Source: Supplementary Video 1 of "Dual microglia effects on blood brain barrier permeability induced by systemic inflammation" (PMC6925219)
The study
The authors use two-photon imaging through a cranial window in living mice to study microglia, blood vessels and the blood-brain barrier during systemic inflammation. Inflammation is induced here by intraperitoneal lipopolysaccharide (LPS), 1 mg/kg once daily for 7 days.

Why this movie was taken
It follows one field in the left primary motor cortex of a Cx3cr1-EGFP mouse before and during the LPS injections; a separate movie with saline is the control. Green is EGFP in microglia (the Cx3cr1 promoter is also active in macrophages and monocytes). Red is blood vessels, filled with a fluorescent dextran injected into the bloodstream. Single panel, one frame per imaging day; the printed day runs from Day -7 to Day 7, and an LPS label marks injection days. Some frames are probably repeats (18 frames, about 13 distinct). White arrowheads in the last frame were added by the authors to mark example cells. Images are probably projections of a z-stack. Scale bar 50 µm.

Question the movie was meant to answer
How do the positions and shapes of microglia, relative to blood vessels, compare across days without and with LPS?

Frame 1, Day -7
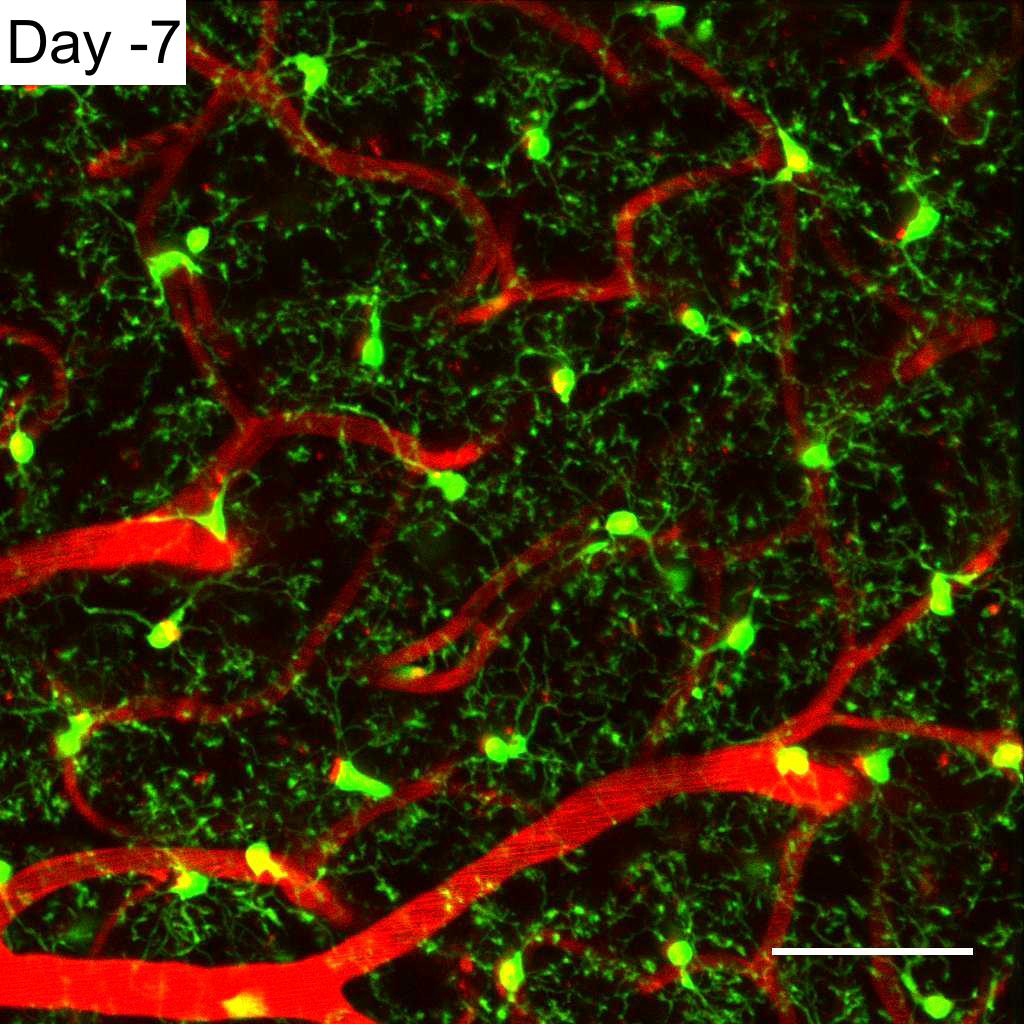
Microglia, the brain's resident macrophages, tile this patch of motor cortex around a tree of blood vessels. In healthy cortex their cell bodies largely stay put for days while their fine processes extend and retract within minutes, sampling synapses, neurons and vessel walls. Endothelial cells joined by tight junctions, with pericytes and astrocyte endfeet, form the blood-brain barrier. Systemic LPS acts mainly through peripheral immune cells and endothelium, whose cytokines and chemokines can relay the alarm to microglia. The week before injection provides each cell's own baseline.

The microglia now look surveillant: roughly thirty EGFP-positive somata are compact and spaced apart, and their thin, branched arbors fill most of the parenchyma between them. Most somata lie off the vessels, but several already sit on capillaries, at branch points or against the large vessel, so vessel association exists before any inflammation. Some of this overlap may come from projecting different depths, and a few bodies along the larger vessels could be perivascular macrophages, which also express EGFP. The dextran stays within sharply bounded vessels, with no obvious diffuse leak, consistent with an intact barrier, at least to this tracer. One frame cannot show whether the somata are stationary; later days will.

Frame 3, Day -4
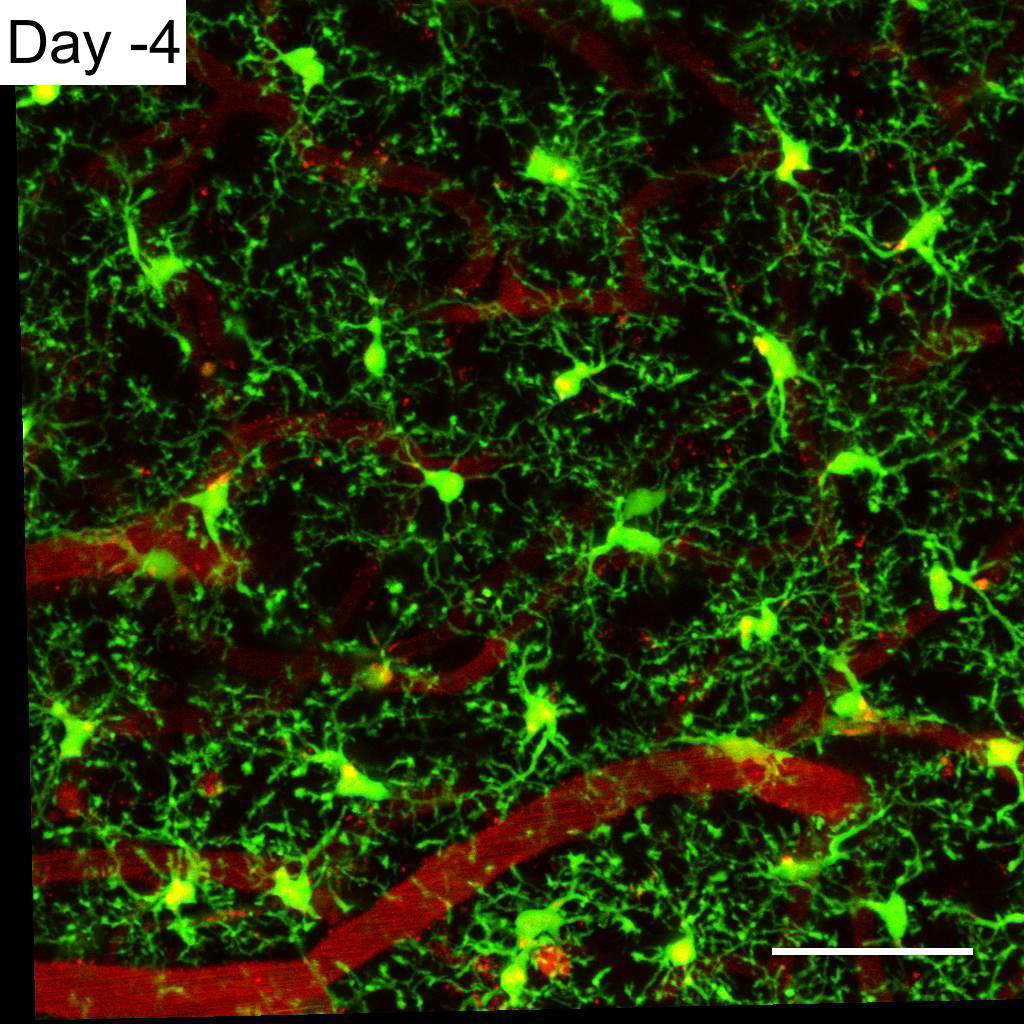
Most microglia keep their territories through these uninjected days, but one and probably two move onto vessels, so such steps do not require LPS. The majority of somata can be matched to the same vessel landmarks, including those at capillary branch points. In the upper half a soma has shifted about 14 µm by Day -6, when its leading process touches a capillary, and by Day -4 it sits against that capillary, about 23 µm from its start. Below the left-hand vessel a cell points a stout process at the wall on Day -6; by Day -4 its spot is empty and a dim body lies on the wall about 20 µm away, either the same cell or one from another depth. Both fit a nucleus drawn into a process that reached the wall first. A cell on the large vessel flattens along it, and a few others disappear or emerge.

By Day -4 the somata look larger and the processes thicker, yet the arbors remain richly branched, so this is not clear activation; brighter EGFP, through gain or depth, could account for much of it. Dextran is dimmer throughout the vessels, probably from dosing or detection rather than lost perfusion. No diffuse leak is evident; the scattered puncta could be endocytosed tracer or autofluorescence.

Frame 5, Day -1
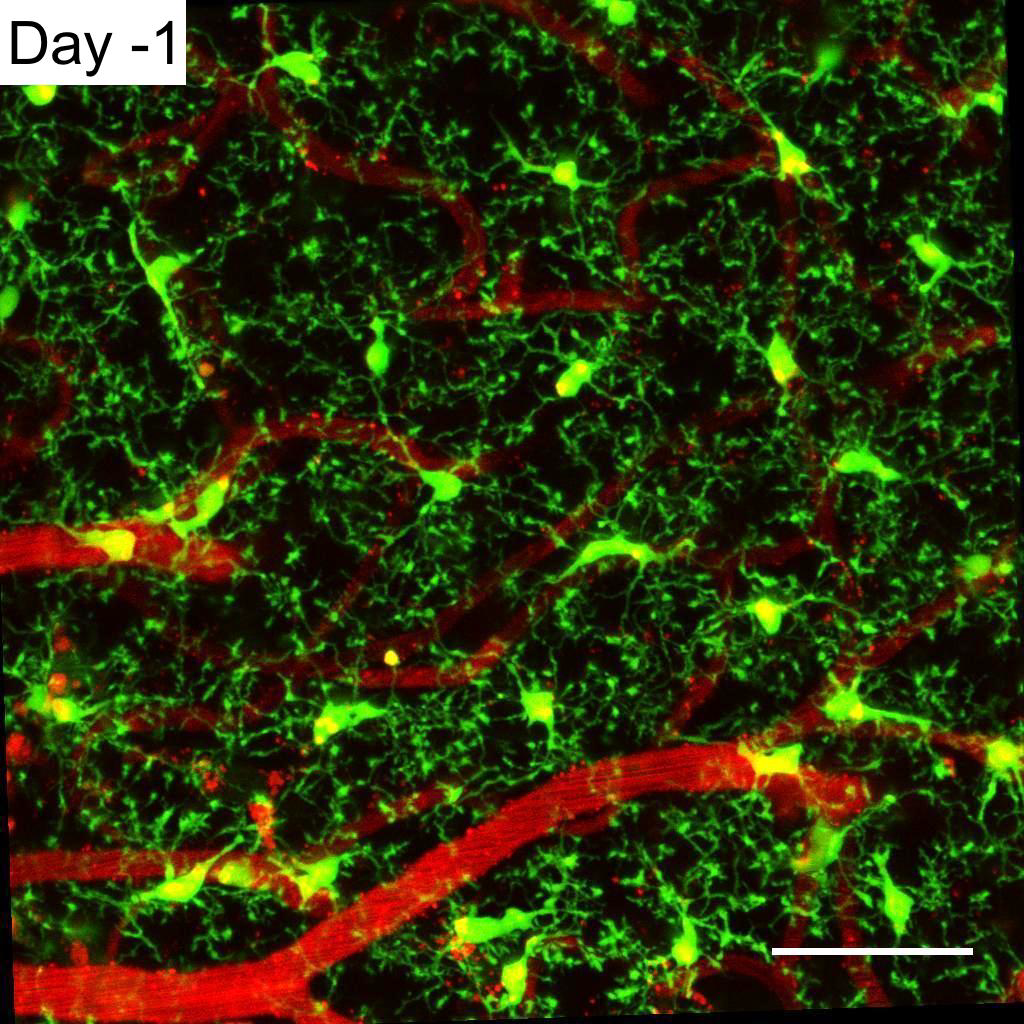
Three more days without LPS leave most of the microglial map intact, yet vessel contact keeps changing, so this cortex is not static at baseline. The cell that had reached a capillary by Day -4 is drawn out along it for some 30 µm at Day -3, then is compact there again at Day -1; a vessel-moulded shape therefore also occurs without LPS. A cell in mid-field stretches into an arc along another capillary by Day -3 and holds that shape, while its faint neighbour is no longer visible. Another soma flattens onto the wall of the left-hand vessel, and a bright one appears beside it where only a dim body lay at Day -4. A parenchymal cell lower in mid-field moves about 16 µm. Some of this could be sampled depth, since the large vessel also dimmed partway along and recovered.

The fuller look of Day -4 persists: somata and processes are about as large and thick at Day -1, with roughly twice the visible process length of Day -7. Gain or depth could explain this, as could a mild response to repeated imaging, so LPS will not start from the Day -7 appearance.

Dextran remains mostly luminal. Granules along vessel walls and clustered nearby may be tracer taken up by endothelium or perivascular macrophages after repeated dosing, or autofluorescence, rather than diffuse leak.

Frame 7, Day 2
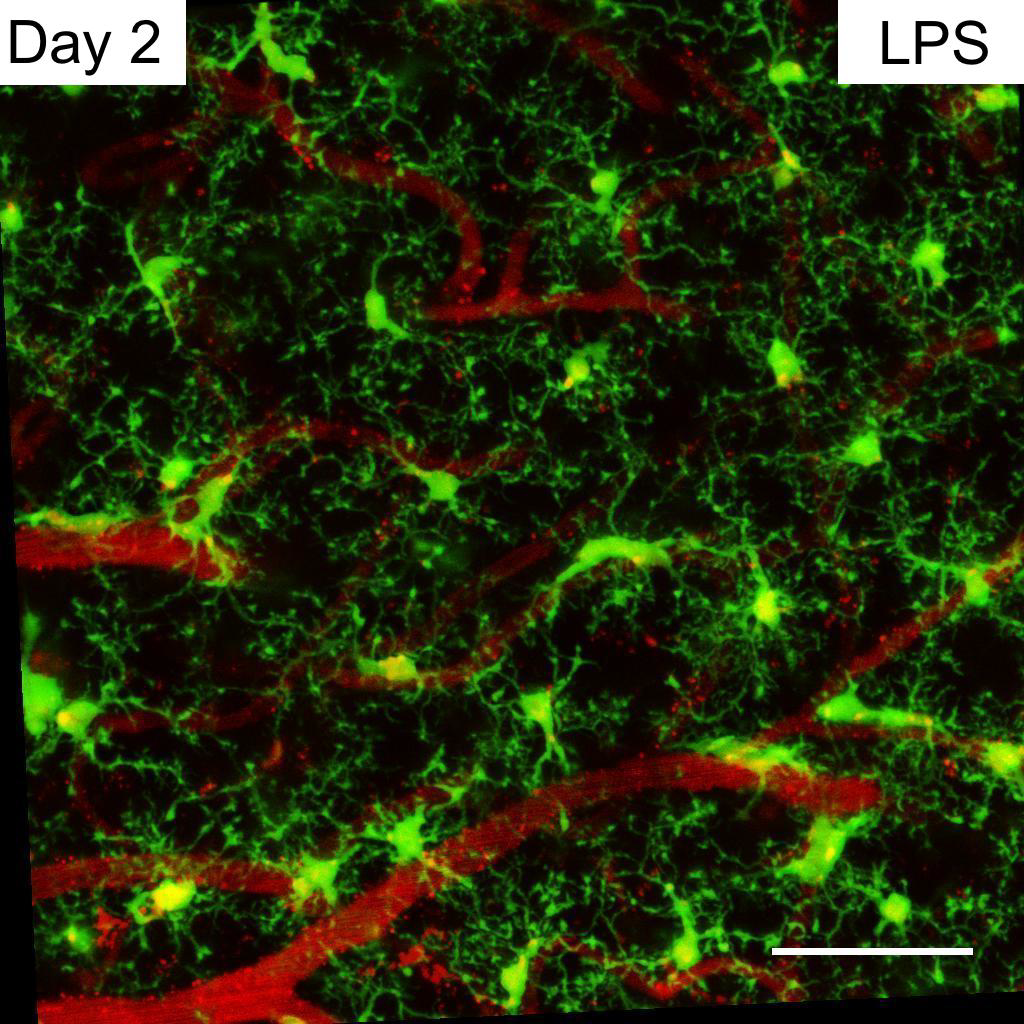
Two days into LPS, a few microglia move onto or toward vessels while the barrier still holds the tracer, but their steps are no larger than those before injection. The clearest case is the mid-field cell already displaced by Day -1. By Day 1 it has moved about 10 µm more and sends a stout process across the nearby capillary; by Day 2 a soma lies on that capillary, about 14 µm away, and the old spot is empty. This contact-then-soma order suggests it followed its process, perhaps toward endothelial or perivascular chemokines. A small bright body already lay where the process ended, so a second cell is not excluded. Another stellate cell appears against the large vessel as one across that vessel disappears; crossing is possible, but so is arrival from another depth.

Cells on the two large vessels flatten along the walls, and two parenchymal somata shift 11-12 µm toward capillaries. Many cells hold position, and one Day 1 capillary-associated cell is gone, so a net shift is only suggestive. Arbors remain branched, without overt amoeboid change. Dextran forms patches but no diffuse haze. At Day 1 a ring of granules about 14 µm across, without EGFP, could be a tracer-laden phagocyte; it is gone by Day 2.

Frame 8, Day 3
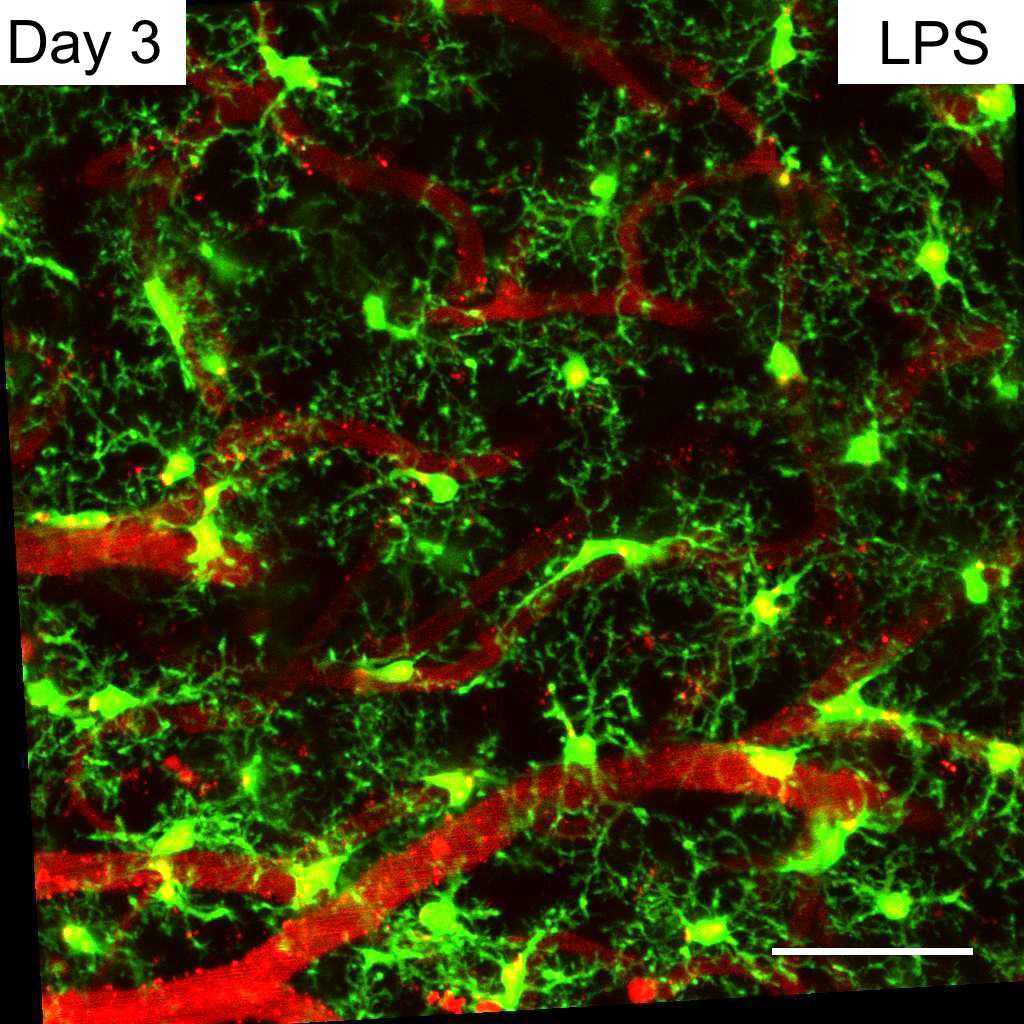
A second microglial cell now appears to step from parenchyma onto a vessel during LPS. At Day 2 its soma lay just off the large vessel with stout processes pointing at the wall. By Day 3 a soma sits on that wall, about 15 µm away, its arms trailing back into the old territory and fine branches spread over the vessel. As with the mid-field cell, the process led and the soma followed, probably up a gradient of endothelial or perivascular chemokine. At least one cell took the same route before injection, so this adds to the count of arrivals without showing that LPS drove it.

Elsewhere, a branched cell is replaced by a rod-like one along a capillary, and two bodies now flank a vessel where one was clear. Traffic is not all inward: the cell that held a capillary branch point since Day -7 has faded to a small remnant, and the stellate cell beside the large vessel has left that spot, with bodies now on a nearby branch and across the vessel, so identities are uncertain.

Many cells hold position and stay branched. Dextran forms discrete blobs, but no haze suggests leakage.

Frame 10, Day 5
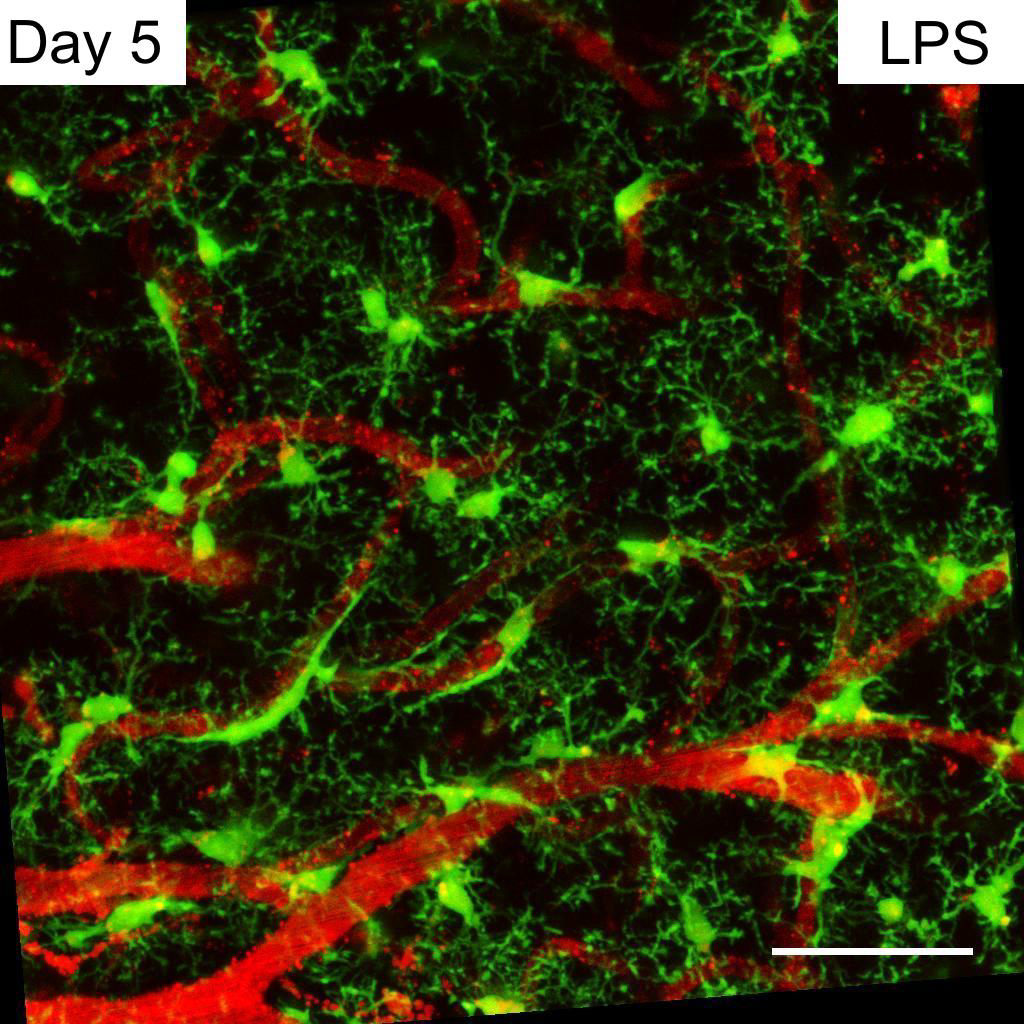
Microglia now sit on capillaries at several new sites, so the vessel shift goes beyond the isolated steps of Days 1-3: 24 of 40 somata centre within 5 µm of a vessel at Day 5, against 11-14 of 24-32 before LPS. In the clearest case, only a small dim body lies in the parenchyma between capillaries at Day 3. By Day 4 a stout cell there reaches an arm to a capillary junction, and by Day 5 a soma is stretched along that capillary, its process following the branch for tens of micrometres. This is again contact first, then soma, as expected if adhesion and chemokine cues at the wall guide it.

A soma near a capillary bend, drifting that way since before LPS, puts arms on it at Day 4 and sits on it at Day 5, some 28 µm from its Day -7 place. Three somata now crowd an arched capillary where one sat before. A new soma on a nearby capillary coincides with the loss of a parenchymal cell about 22 µm away, though identity is unproven. Traffic remains two-way: a cell long seated on a capillary dwindles at Day 4 and is gone, and the Day 2 arrival in mid-field has faded. Sampled depth may contribute.

Arbors stay branched, arguing against wholesale amoeboid conversion. Dextran shows no diffuse haze, but discrete granules along vessel walls roughly double after Day 3, perhaps from tracer uptake.

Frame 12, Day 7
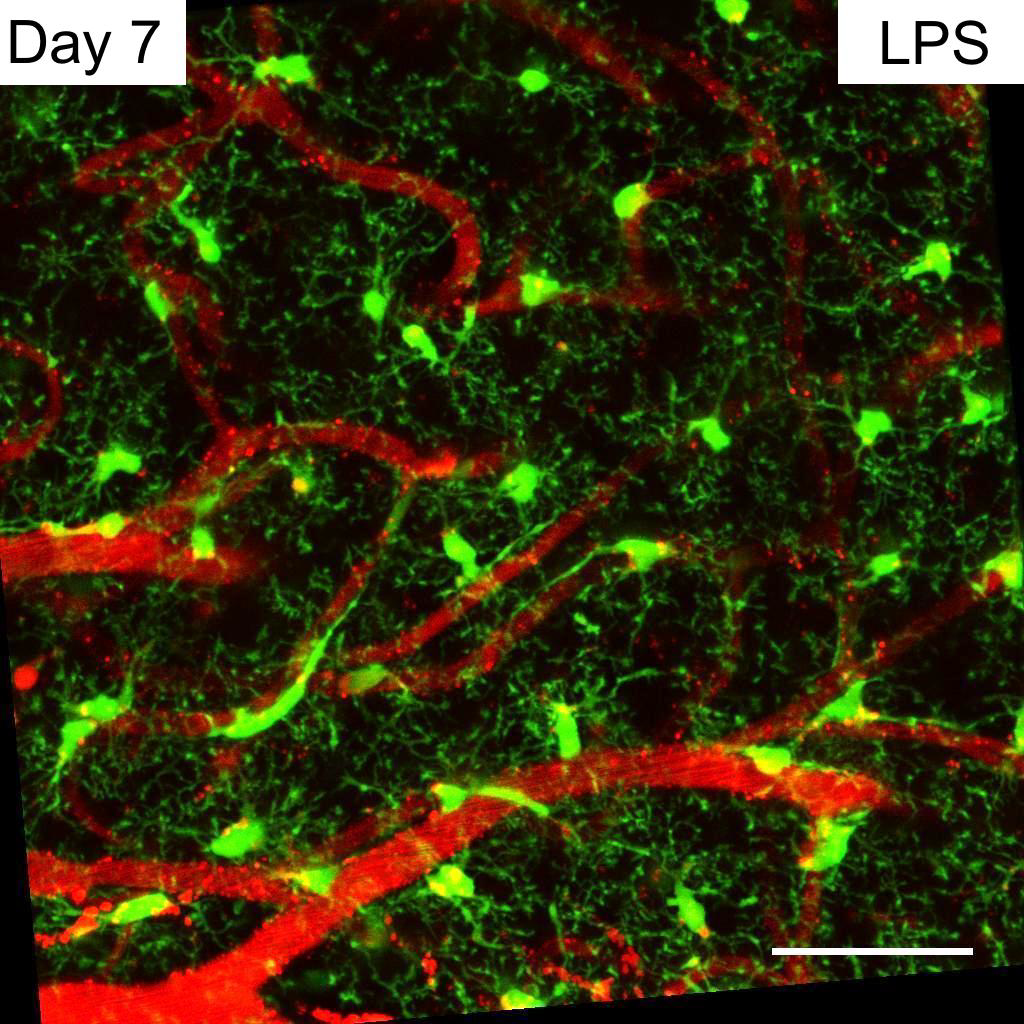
By Day 7 microglia are both settling on vessels and redistributing among them, so attachment looks dynamic rather than a one-way build-up. At Day 6 a branched cell, perhaps one of those leaving the arched capillary, lies between two capillaries and plants a foot on one; by Day 7 its soma is compact, with a long process following that wall. On the large vessel, near where a soma arrived at Day 3, an elongated cell stands end-on at Day 6 and Day 7, extending into the parenchyma. A rod-shaped cell remains moulded to its capillary.

Elsewhere contact loosens: the three-cell cluster on the arched capillary thins out, a soma stretched along a nearby capillary is gone by Day 7, and one cell near the left-hand vessel has apparently moved about 15 µm away by Day 6. Sampled depth may explain some losses.

Arbors look sparser and somata crisper than at Day 6, with visible process length down by about 40%. Partial retraction is possible, but Day -7 looked equally sparse, so brightness or depth could also explain it. No diffuse dextran haze is evident, which does not exclude leakage of smaller molecules.

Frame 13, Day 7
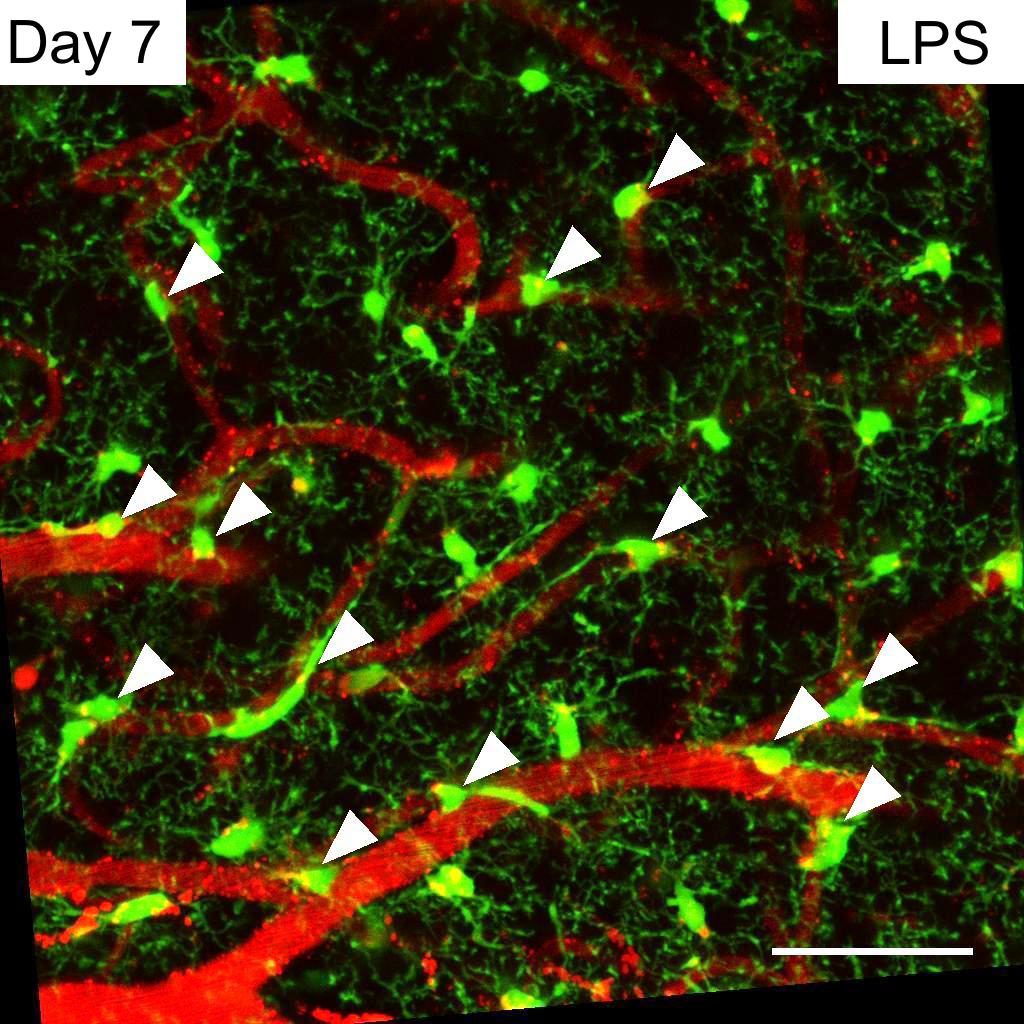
No new biology separates these frames: every soma, process and vessel is identical, so this is the same Day 7 tissue with the authors' markers added. The thirteen marked cells have somata on vessel walls, some flattened along the large vessels, some seated at capillary bends or branches, and one stretched into a rod along its capillary. Close fitting to the wall would suit adhesion to the vascular basement membrane or endfeet, though these are unlabelled.

The markers do not separate new arrivals from cells already on vessels before LPS. Nine of the thirteen sites had a soma within 10 µm by Day -1, five of them already at Day -7. Four are occupied only during LPS: two on the upper capillaries, the rod-shaped cell, and one on the wall of the large vessel. Some could be perivascular macrophages. Many other microglia remain in the parenchyma with branched arbors, so the response looks like recruitment of a subset rather than wholesale conversion.

In other work microglia gathered at vessels can protect the barrier, since depleting them worsens leak under hypoxia (PMC7592567). Here the large-scale tracer containment argues against gross leakage but cannot settle which role they play.

